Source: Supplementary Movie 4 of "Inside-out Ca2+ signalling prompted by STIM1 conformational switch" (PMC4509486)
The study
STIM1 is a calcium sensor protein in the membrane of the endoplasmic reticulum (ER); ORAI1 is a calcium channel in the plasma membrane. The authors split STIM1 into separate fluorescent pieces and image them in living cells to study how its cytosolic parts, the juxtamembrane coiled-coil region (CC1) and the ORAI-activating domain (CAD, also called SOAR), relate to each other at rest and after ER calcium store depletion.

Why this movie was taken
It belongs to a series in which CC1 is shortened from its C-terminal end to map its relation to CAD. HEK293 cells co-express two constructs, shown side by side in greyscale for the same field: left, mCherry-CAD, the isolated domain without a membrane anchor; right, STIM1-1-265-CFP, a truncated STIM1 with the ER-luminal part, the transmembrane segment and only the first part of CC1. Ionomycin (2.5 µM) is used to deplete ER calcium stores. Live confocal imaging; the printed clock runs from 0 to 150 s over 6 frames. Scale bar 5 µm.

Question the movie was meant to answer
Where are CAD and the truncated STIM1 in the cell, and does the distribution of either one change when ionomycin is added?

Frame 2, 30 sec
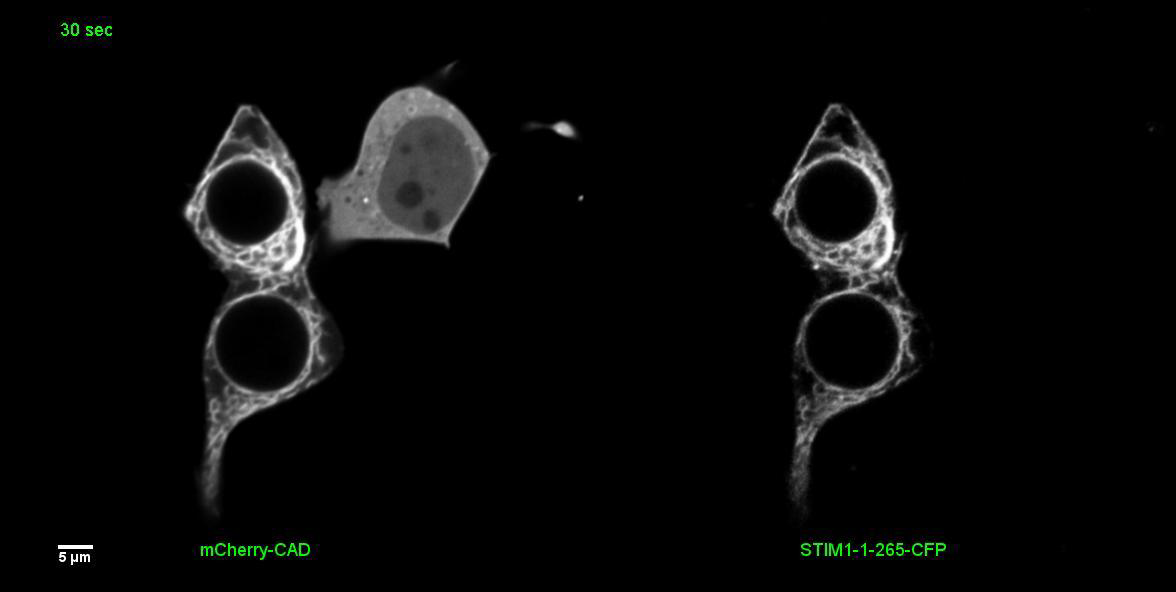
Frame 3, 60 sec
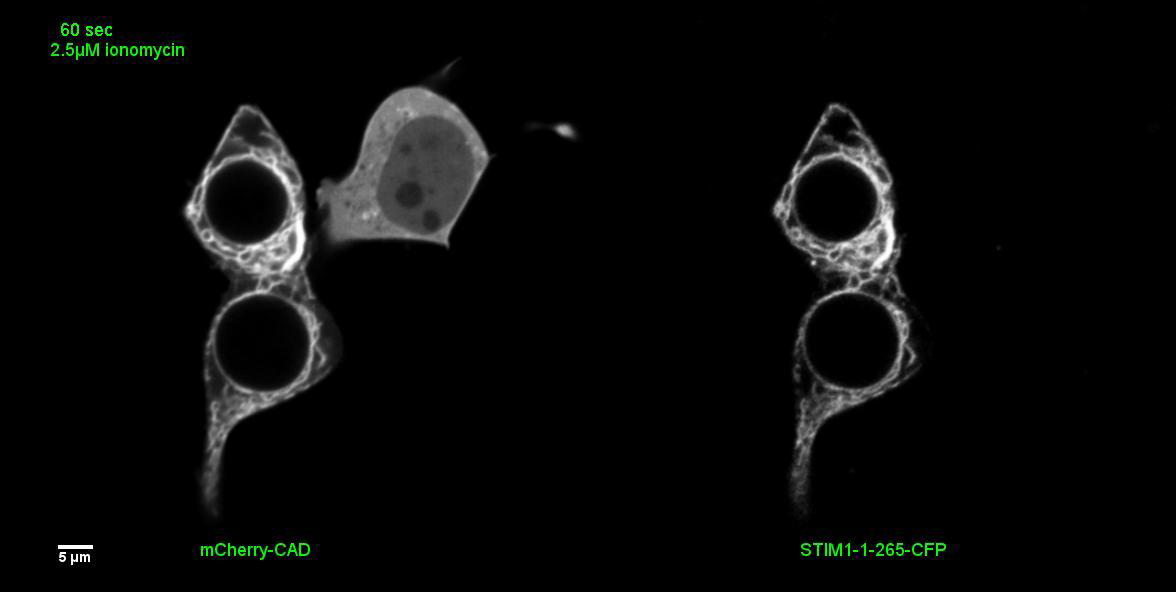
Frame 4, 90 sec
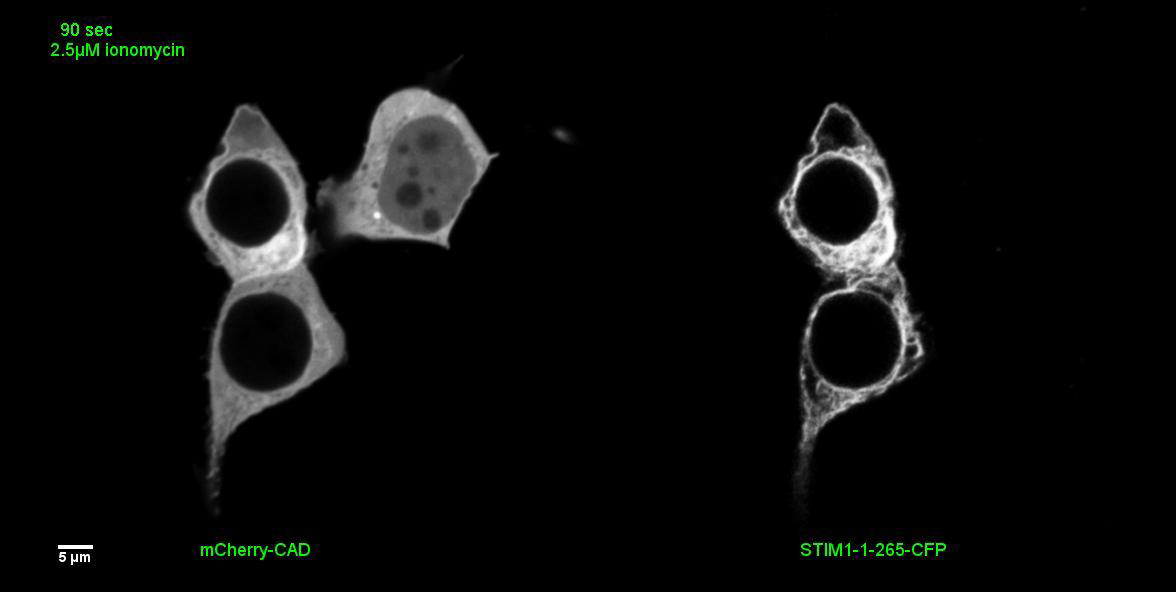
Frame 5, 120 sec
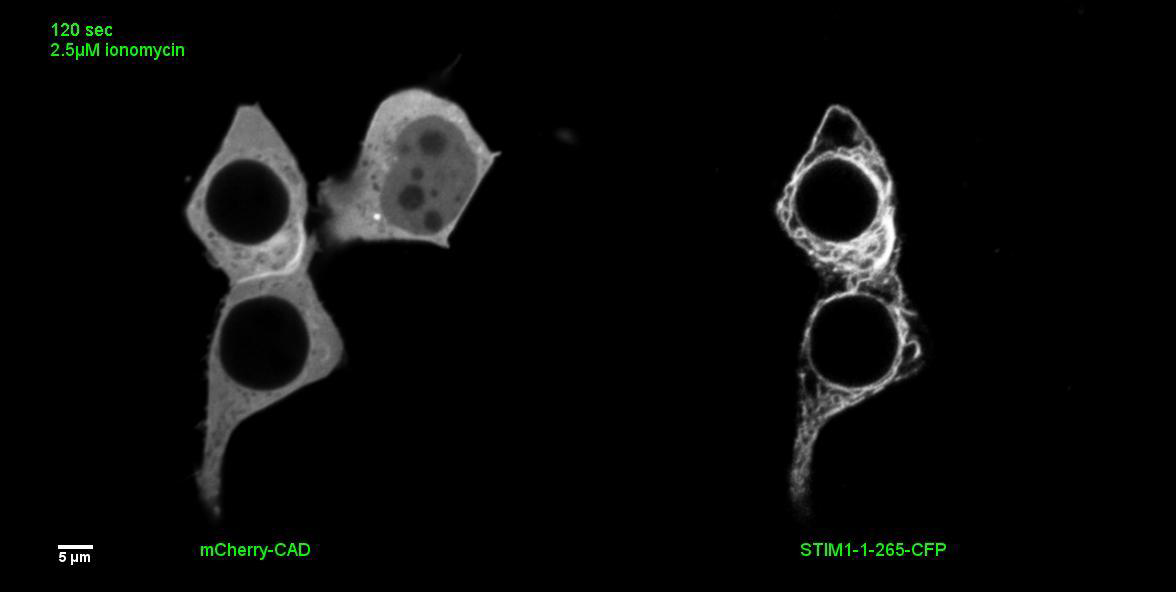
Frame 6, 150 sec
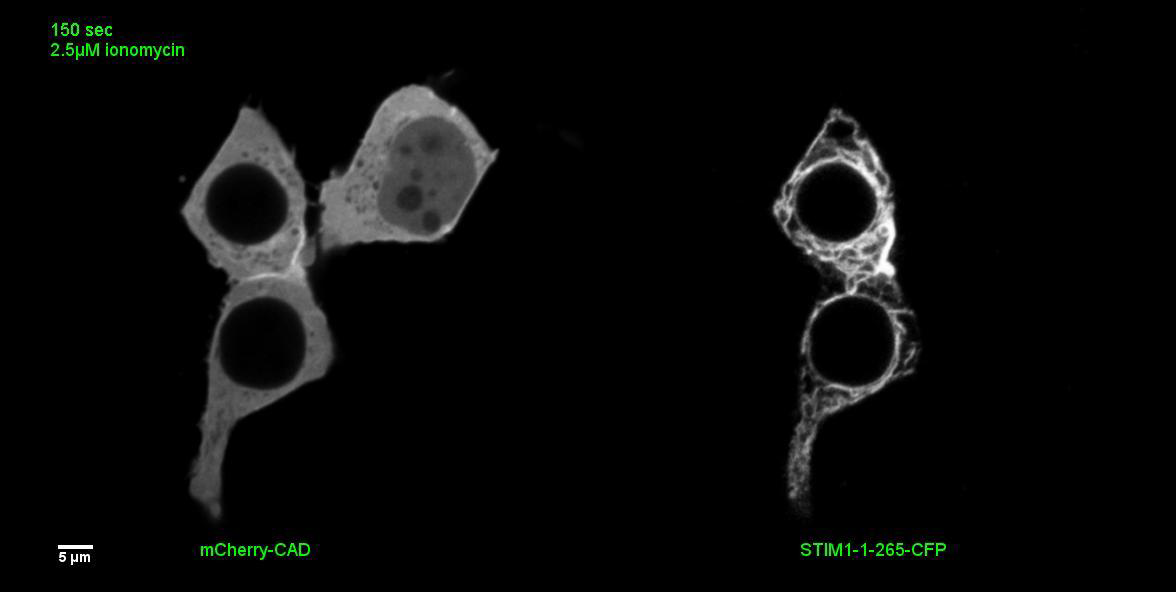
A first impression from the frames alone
A CC1 fragment ending at residue 265 both holds CAD on the ER and lets it go after ionomycin. Seen: mCherry-CAD copies the STIM1-1-265 nuclear rim and tubules through 60 s, is largely cytosolic at 90 s, and is almost even by 120 to 150 s. The anchor stays reticular throughout, and CAD is diffuse in the neighbour without detectable CFP. Established: the luminal domain senses calcium, and CC1 is thought to clamp CAD. Inference: the contacts needed for holding and for release both lie before residue 265, and release does not require the rest of CC1 or a covalent link to CAD. Ionomycin also raises cytosolic calcium, so luminal sensing is not isolated as the cause.

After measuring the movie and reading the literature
Short STIM1 piece holds, then frees, CAD
In two of two cells, a STIM1 fragment cut off at residue 265 keeps the separate CAD domain on the ER at rest and lets most, not all, of it go into the cytosol after ionomycin, which is what the source paper made this movie to show and already plots.

STIM1 is held inactive at rest by contact between its CC1 helix and its CAD domain. The movie asks whether a STIM1 cut off at residue 265 can still hold a separate CAD and let it go.

First, what cannot be tested here: there is no vehicle, no ER calcium signal, no luminal mutant and no add-back. The cause of release is therefore not shown, and the sample is two cells in one field.

The observation is real in 2 of 2 cells. CAD copies the anchor for three frames, with correlations of 0.93 to 0.95, then falls to 0.65 and 0.25 at 150 s. CAD fills cytosol at the upper cell's apex where the anchor is almost absent, while the anchor keeps its network. The one neighbour without visible anchor has diffuse CAD throughout. Focus or bleaching would not alter one channel's pattern and spare the other's.

Several measurements limit it. Against a shifted-image null, the upper cell still keeps CAD on the ER at 150 s (slope 0.33, null maximum 0.13); the lower cell is near the null. Release is thus clearly incomplete in 1 of 2 cells. Raw correlation is a weak measure: diffuse SOAR beside C227W still gives 0.51 to 0.66. The frame labelled ionomycin at 60 s is unchanged.

In the other movies, one cell with wild-type STIM1-1-310 holds and releases SOAR, and one with C227W does not hold it.

The inference is supported within limits: CC1 up to 265 is enough for holding and for most of the release, without a covalent link. Since C227W frees SOAR without ionomycin, a change in the membrane segment suffices; that favours luminal signalling but does not prove it here.

This is the paper's own result. The movie title states it, Figure 4f plots the FRET fall for 1-265, Supplementary Figure 5b plots its colocalization, and the text narrows the site to 255-265. The nearest other paper that I opened, PMC9304783, uses the same assay and calls it hold-and-release. PMC4246082 reaches the CC1-alpha1 clamp independently. Nothing of the main finding is left as new.

One loose end remains. In Figure 4f, 1-265 and 1-261 keep about two thirds of their FRET, and 1-310 less than half (my readings). L265 mutants also release incompletely. But 1-260 and 1-258 fall to low levels, and 1-310 endpoints vary between the paper's experiments. Matched cells with one tag would decide. The finding is sound but not new.

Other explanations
1. Cytosolic calcium or ionomycin itself detaches CAD. For: no vehicle or luminal mutant here. Against: the transmembrane mutant C227W frees SOAR before ionomycin (1 cell; FRET in Fig. 4b,c and Supp. Fig. 10), and Methods state calcium-free HBSS before imaging in at least the puncta work. That shows an anchor change is enough, not that it is the cause here. About 12%.
2. Focus, bleaching or display scaling. For: both channels rise at 90 s. Against: CFP stays reticular in the same frames; apex gains CAD without CFP. About 1%.
3. ER fragmentation. Against: CFP texture and rim kept. About 1%.
4. Residual upper-cell signal is crowding or thickness, not retention. For: Movie 3 shows diffuse SOAR still gives raw r 0.51-0.66. Against: fine-texture slope 0.33 exceeds the null maximum 0.13. Open for the amount retained.
5. CAD line at the cell-cell border (x=246, 120 s: CAD 164 over about 120, CFP about 33): membrane ORAI1 or cell overlap; one border, unresolved.

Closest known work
PMC4509486 (source; opened): same constructs, result and inference; 1-261, even shorter, also holds and releases. Nothing of the main finding is left as new.
PMC9304783 (nearest other paper; opened, passages): same two-component assay with STIM1-1-342 and YFP-CAD, called 'hold-and-release'; L265A keeps FRET high after ionomycin. Differs: full CC1, point mutants, not truncations. It already covers the idea that residue 265 tunes release.
PMC4246082 (opened, passages): CC1-alpha1 (233-276) with CC3 is the dominant clamp; STIM1 lacking CC1-alpha2/alpha3 is still store-operated. Differs: tethered fragments without a luminal domain in FIRE, and L251 as the mutated site.
PMC8651296, PMC12718381, PMC12871627: not opened, search openings only.

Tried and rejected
Retention compared across movies: 1-265 ends at slope 0.27 and 0.13, 1-310 at 0.26, C227W 0.06-0.13. The 1-310 value is affected by a juxtanuclear SOAR clump and tags differ, so no ranking is claimed.
My earlier statement that the lower cell 'reaches the C227W level' holds for slope only, not for high-pass r (0.44 against 0.11-0.26), and is withdrawn as a test of complete release.
Nuclear entry of freed CAD: nuc/cyt from about 0.02 to 0.035-0.04, may be out-of-focus light.
Lower-lobe patch of a check discarded: ER moved in at 90 s, cell edge moved out at 150 s.
Border CAD line: one border, overlap not excluded.

